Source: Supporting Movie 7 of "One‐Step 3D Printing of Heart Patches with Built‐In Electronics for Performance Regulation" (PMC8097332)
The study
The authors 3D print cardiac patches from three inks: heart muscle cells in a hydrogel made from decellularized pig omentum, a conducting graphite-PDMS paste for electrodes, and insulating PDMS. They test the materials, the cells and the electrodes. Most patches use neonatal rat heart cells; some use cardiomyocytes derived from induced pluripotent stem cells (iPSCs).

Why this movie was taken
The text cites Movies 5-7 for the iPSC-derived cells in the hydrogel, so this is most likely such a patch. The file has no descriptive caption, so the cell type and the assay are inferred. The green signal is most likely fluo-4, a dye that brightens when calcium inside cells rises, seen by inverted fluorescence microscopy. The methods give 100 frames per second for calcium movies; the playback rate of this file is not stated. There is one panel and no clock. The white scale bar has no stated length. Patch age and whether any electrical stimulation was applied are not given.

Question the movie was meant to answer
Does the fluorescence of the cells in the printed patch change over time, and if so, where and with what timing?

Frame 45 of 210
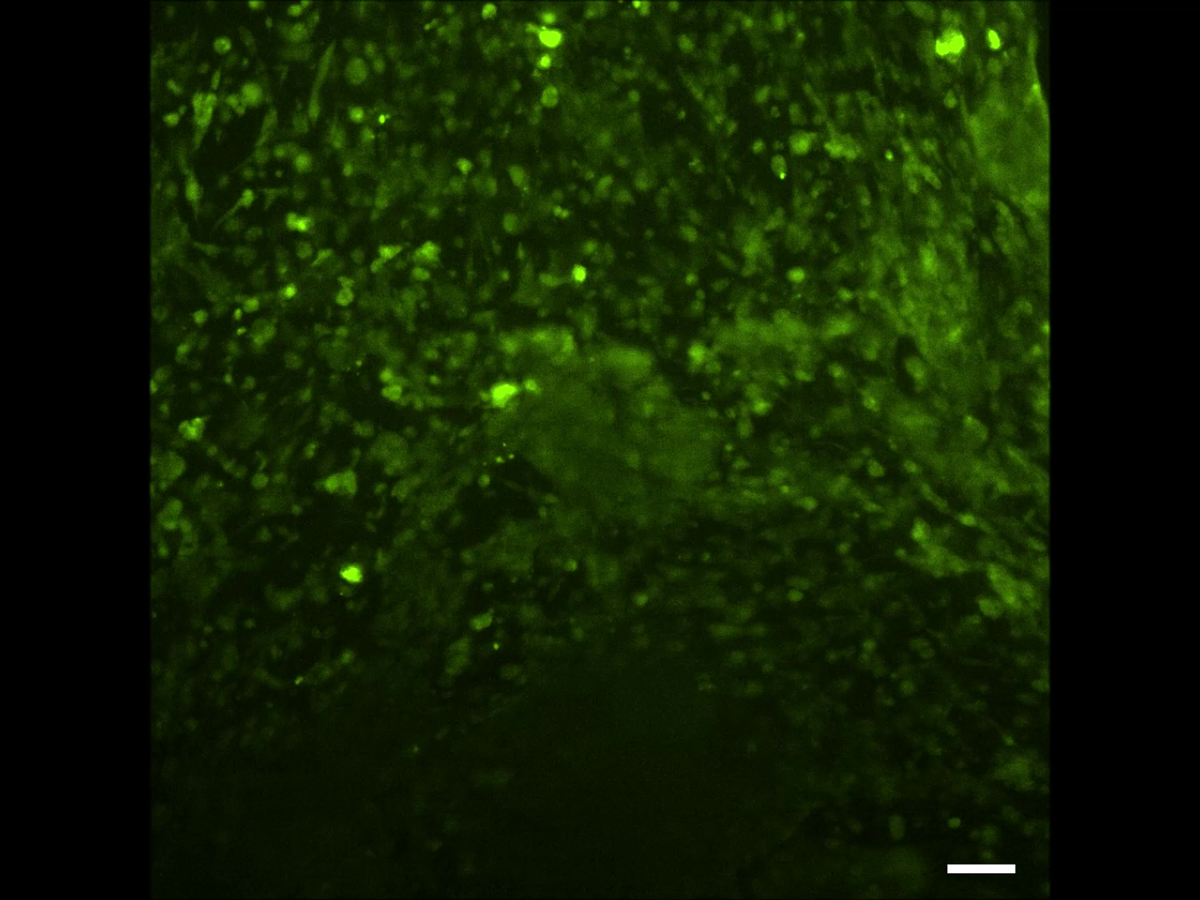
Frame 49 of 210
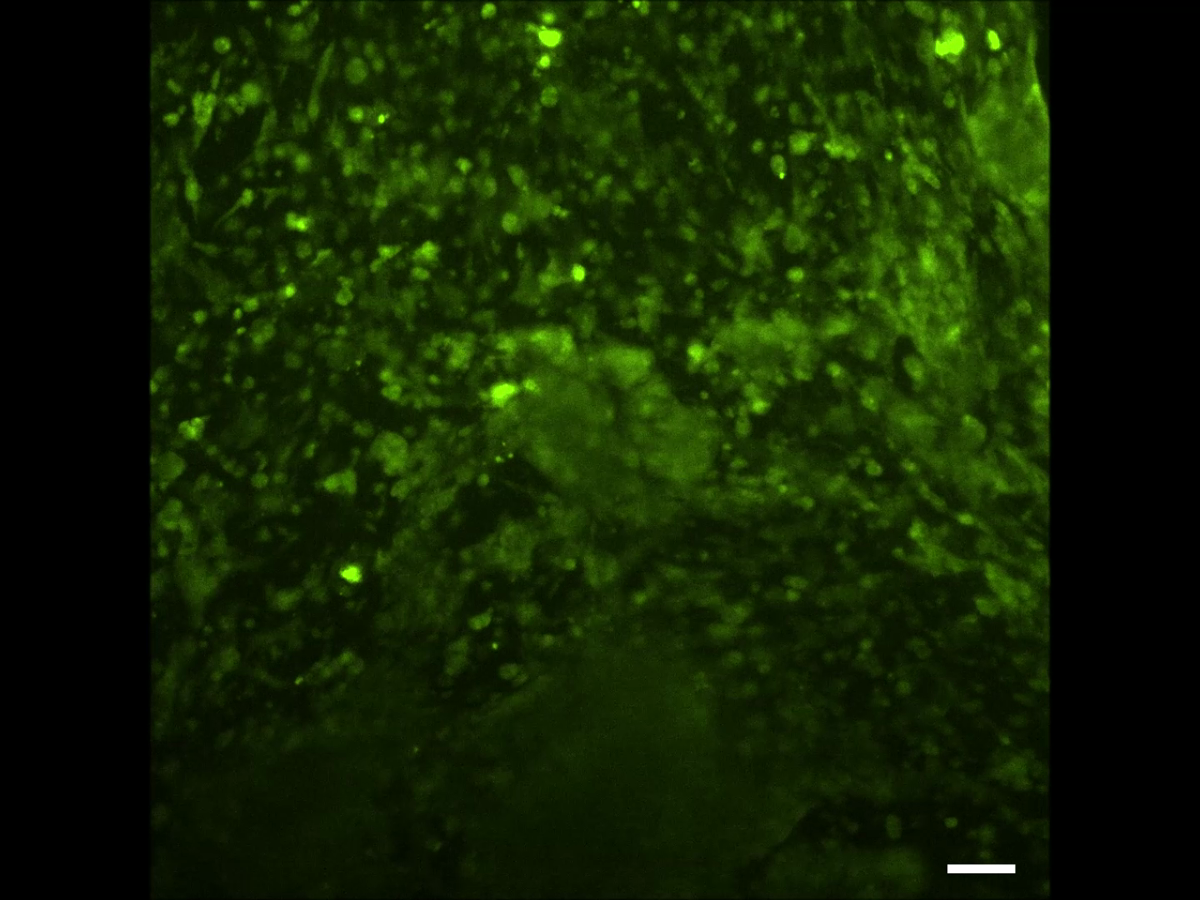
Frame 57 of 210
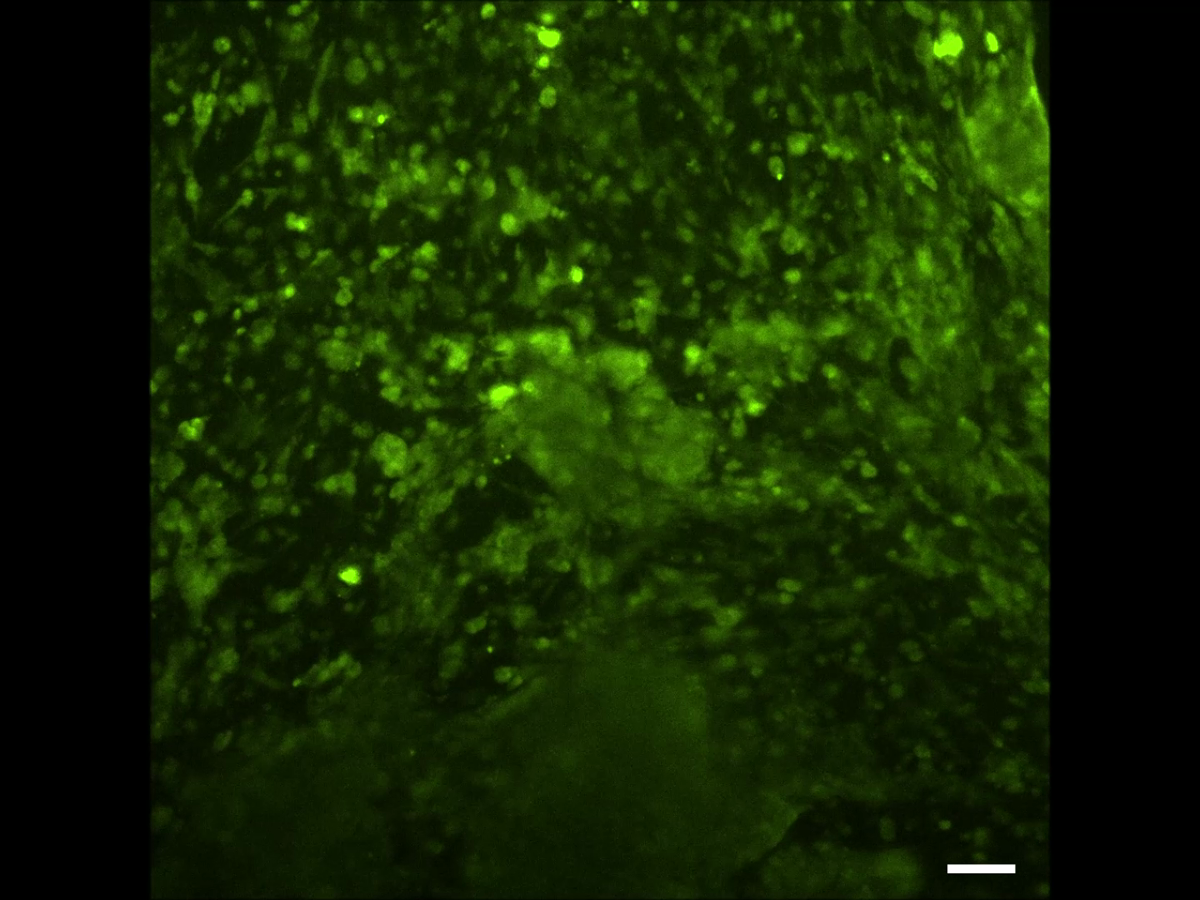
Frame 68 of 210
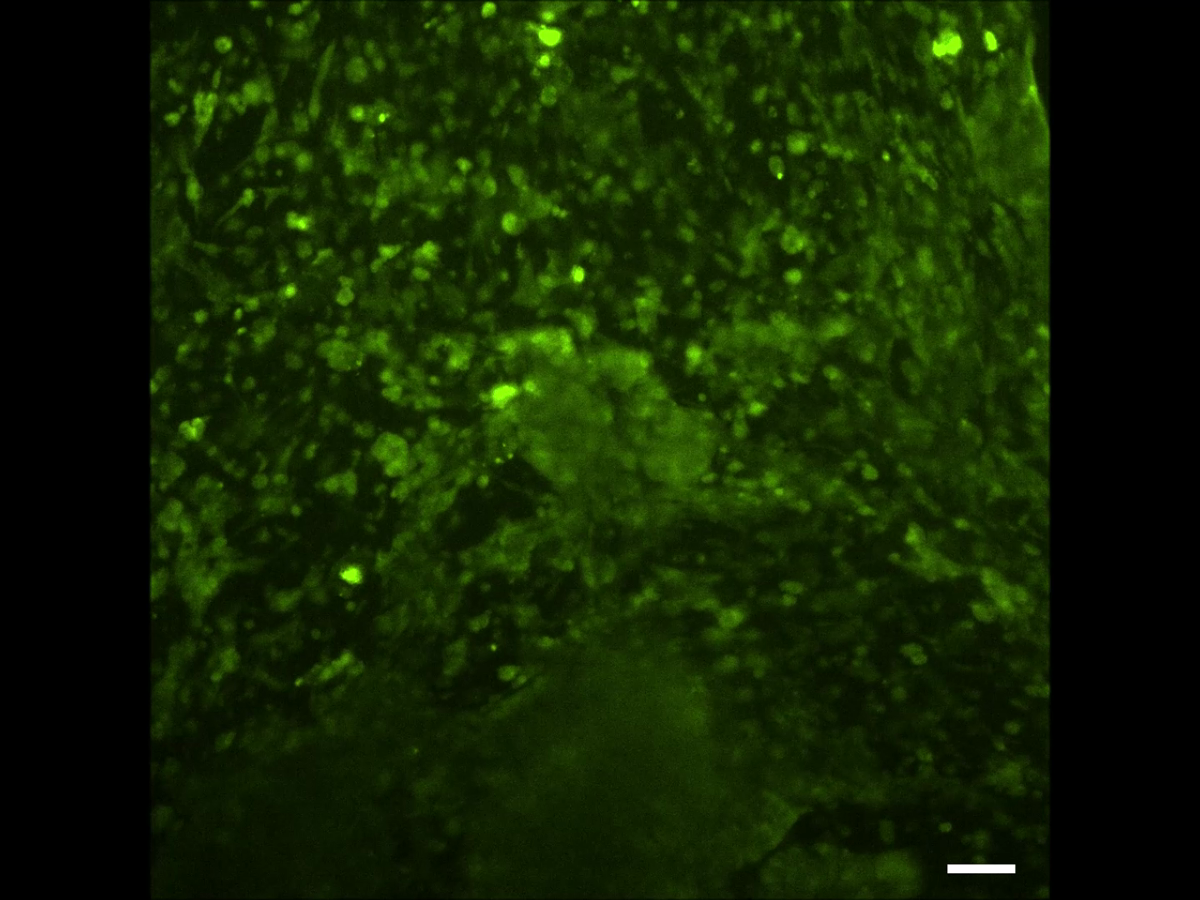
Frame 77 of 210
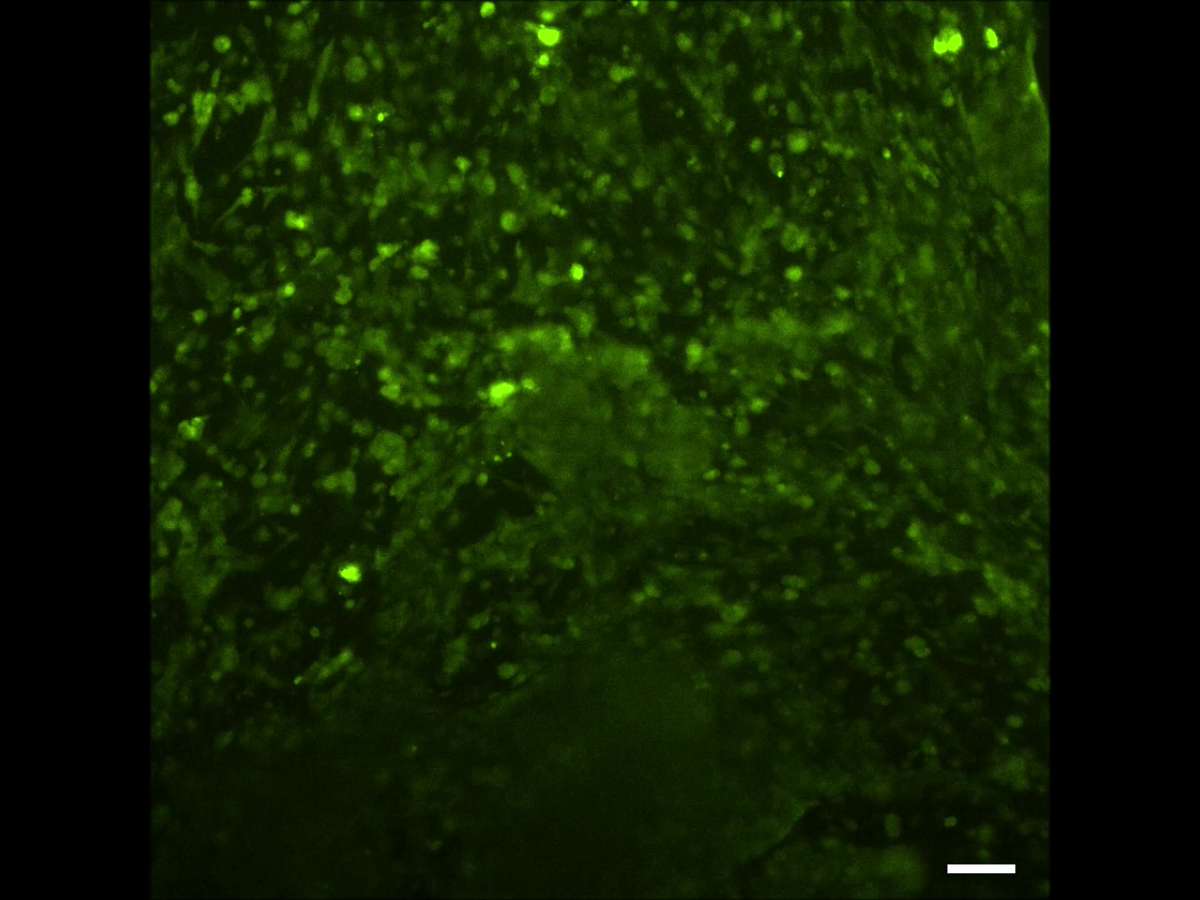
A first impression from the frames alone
The deep mass behaves like a protected (parasystole-like) focus: it can lead the cluster, but the cluster's beat does not fire or reset it. Seen: the mass starts near frames 46, 113 and 178, intervals of about 67 and 65. When the cluster fires near 94, the mass stays dark for about 19 more frames and still fires on its own schedule. At 178-182 the order reverses: the mass, then the cells between, then the cluster. Known: a parasystolic focus is shielded by entrance block and captures its surroundings only when they are excitable. Source-sink mismatch can make conduction depend on direction, because a small bundle struggles to drive a large thick tissue while the reverse is easier. Inference: the thick mass may be the large source, reached through a narrow bridge. The near coincidence at 44-46 would then be chance. Refractoriness of the mass at 94 is not excluded, because it had fired 48 frames earlier. Only three onsets are visible.

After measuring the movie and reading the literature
Deep mass paces itself but is not protected
In a printed heart patch, a thick clump of cells can beat on its own, but in 2 of 6 filmed beats a wave appears to enter it from neighbouring cells, so it is probably not the shielded pacemaker first proposed.

The first reader saw a deep, blurred mass of heart cells in a printed patch that seemed to keep its own time, as a parasystolic focus does: it fires on schedule and is shielded from its neighbours. The timings are right. The shielding is not supported, though decisive tests (pacing, voltage dye, many more beats) cannot be run here.

In the main movie the mass lights at frames 46, 113 and 178.5, the lobed cluster above it at 45, 94 and 180.5, and a third focus on the right every 48 frames. At 94 the right-hand wave crosses the cluster and stops before the mass, which shows no rise. At 113 the mass fires by itself and its wave stops at the recently fired cluster. At 178 the mass fires first and the cluster follows. So the mass is a pacemaker, and block at its border is real.

The beat at 46 points the other way. The wave comes down from the cluster through the bridge and sweeps the mass from top to bottom (slope +0.62 frames), whereas at 113 and 178 it runs upward (-0.78 and -0.33). The top-first sign survived every threshold, block size and motion correction tried; the upward sign is weaker in the lower mass at the highest threshold.

Movie 6 contains the same tissue at 0.40 scale (match 0.82). There the mass ignores the cluster once (38) and leads it once (72 before 76). But at 176-180 a wave enters the mass from the top only 45 frames after its last beat (slope +1.37), and its intervals are about 80, 61 and 45. A protected focus with a fixed period would not do that.

In all, 2 of 6 mass beats are top first, 3 of 6 bottom or centre first, 1 undecided; of 5 cluster beats that came before the mass, 2 were blocked, 2 were followed by entry, 1 is undecided. The best account is competing pacemakers joined by weak bridges that sometimes fail. Against it: only two entries; the one at 46 came when the mass was nearly due; and in Movie 6 the bridge led the main cluster, so a side path may have carried the wave. Why entry failed after 46-48 frames but succeeded after 44-45 is unknown. Calcium is only a proxy for voltage.

The paper does not discuss this. Figure S7c plots three areas with unequal timing but not the mass, and its peaks match Movie 6 rather than the Movie 7 named in its caption. Incomplete coupling of stem-cell grafts and resetting of iPSC heart-cell spheroids are published (PMC7523067; PMC12900431). This is a known kind of behaviour, and a caution that a short recording can mimic parasystole.

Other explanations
1. True parasystole with a fixed protected schedule (about 7%). For: M7 alone gives about 63.5, 67 and 65, and a block at 94. Against: Movie 6 intervals of about 80, 61 and 45 in the same tissue; top-first spread in 2 of 6 beats.

2. Plain rate-dependent refractoriness of mass or bridge as the reason for the blocked beats (about 50%; compatible with the best explanation). For: both blocks (2 of 2) came about 46-48 frames after the last mass beat, whereas M7 46 was entered after about 63. Against: Movie 6 179 was entered after 44-45 frames. Cycle-length memory or two wavefronts adding together (the lower-left patch fired at 174.6) could account for it; untested.

3. Permanently one-way conduction from source-sink mismatch (about 10%). For: the mass leads the cluster at M7 178 and Movie 6 72. Against: the 2 top-first beats; and the mass wave also failed upward at 113, when the cluster had just fired.

4. Very slow conduction from cluster (94) to mass (113) (under 5%). Against: the wave stops at y about 580, no front is seen in between, and 113 begins in the mass and travels up.

5. Wandering start site within a self-firing mass (about 10%). For: few beats, and calcium imaging cannot see the trigger. Against: both top-first beats continue a front that had just reached the bridge.

6. Modulated parasystole, where blocked arrivals shift the mass clock (about 10%): the Movie 6 interval of about 80 held two blocked arrivals (30.7, 37.7), but M7's blocked beat gave only about 2 frames of delay. Too few beats.

7. Focus change, scatter or editing artefact (under 3%): checks.
Rivals overlap, so the figures do not sum to 100%.

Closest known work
NEAREST OPENED: PMC12900431 (passages read): phase-response curves of human iPSC heart-cell spheroids and a modulated-parasystole model. Same: a spontaneous clump reset by arriving beats, with refractory period and delay. Differs: light-paced spheroids and patient ECGs. Left as new: only the imaged example in a printed patch, with entry in some beats and block in others.

PMC7523067 (passages read): stem-cell grafts in guinea-pig hearts with incomplete host-graft coupling and activation varying beat to beat; slow recovery proposed as functional block. Same: poorly coupled autonomous stem-cell mass. Differs: graft in a heart.

Search abstracts only, not opened: PMC4452796, unstable spontaneous activity in rat monolayers; PMC4533242 and PMC5874259, thin-to-thick block and source-sink mismatch in infarcted hearts; PMC12666964, clinical definition of parasystole by constant interval and entrance block; PMC6548966, the omentum-hydrogel patch precursor.

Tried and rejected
Fixed-period clock for the mass: rejected by Movie 6 intervals. Slow conduction from 94 to 113: no travelling front found. Weak signal in the mass at the blocked beats: none in M7 (-0.02 to -0.05 of a beat); in Movie 6, +0.04 at mass top and -0.06 at mass bottom, taken as noise. Direction at Movie 6 134 undecided (slope 0.20 [-0.28, 0.74]; also), not used. Lower-left and left fits for the earlier beat were unstable and not used. Virtual-onset fit tested by leave-one-out: errors 0.2-1.2 frames for the M7 mass and up to 1.7 elsewhere, so the M7 prematurity argument was downgraded. Movie 5 motion: sampled blocks move together, many repeated frames, not usable. Two scripts stopped part-way and were rerun corrected.

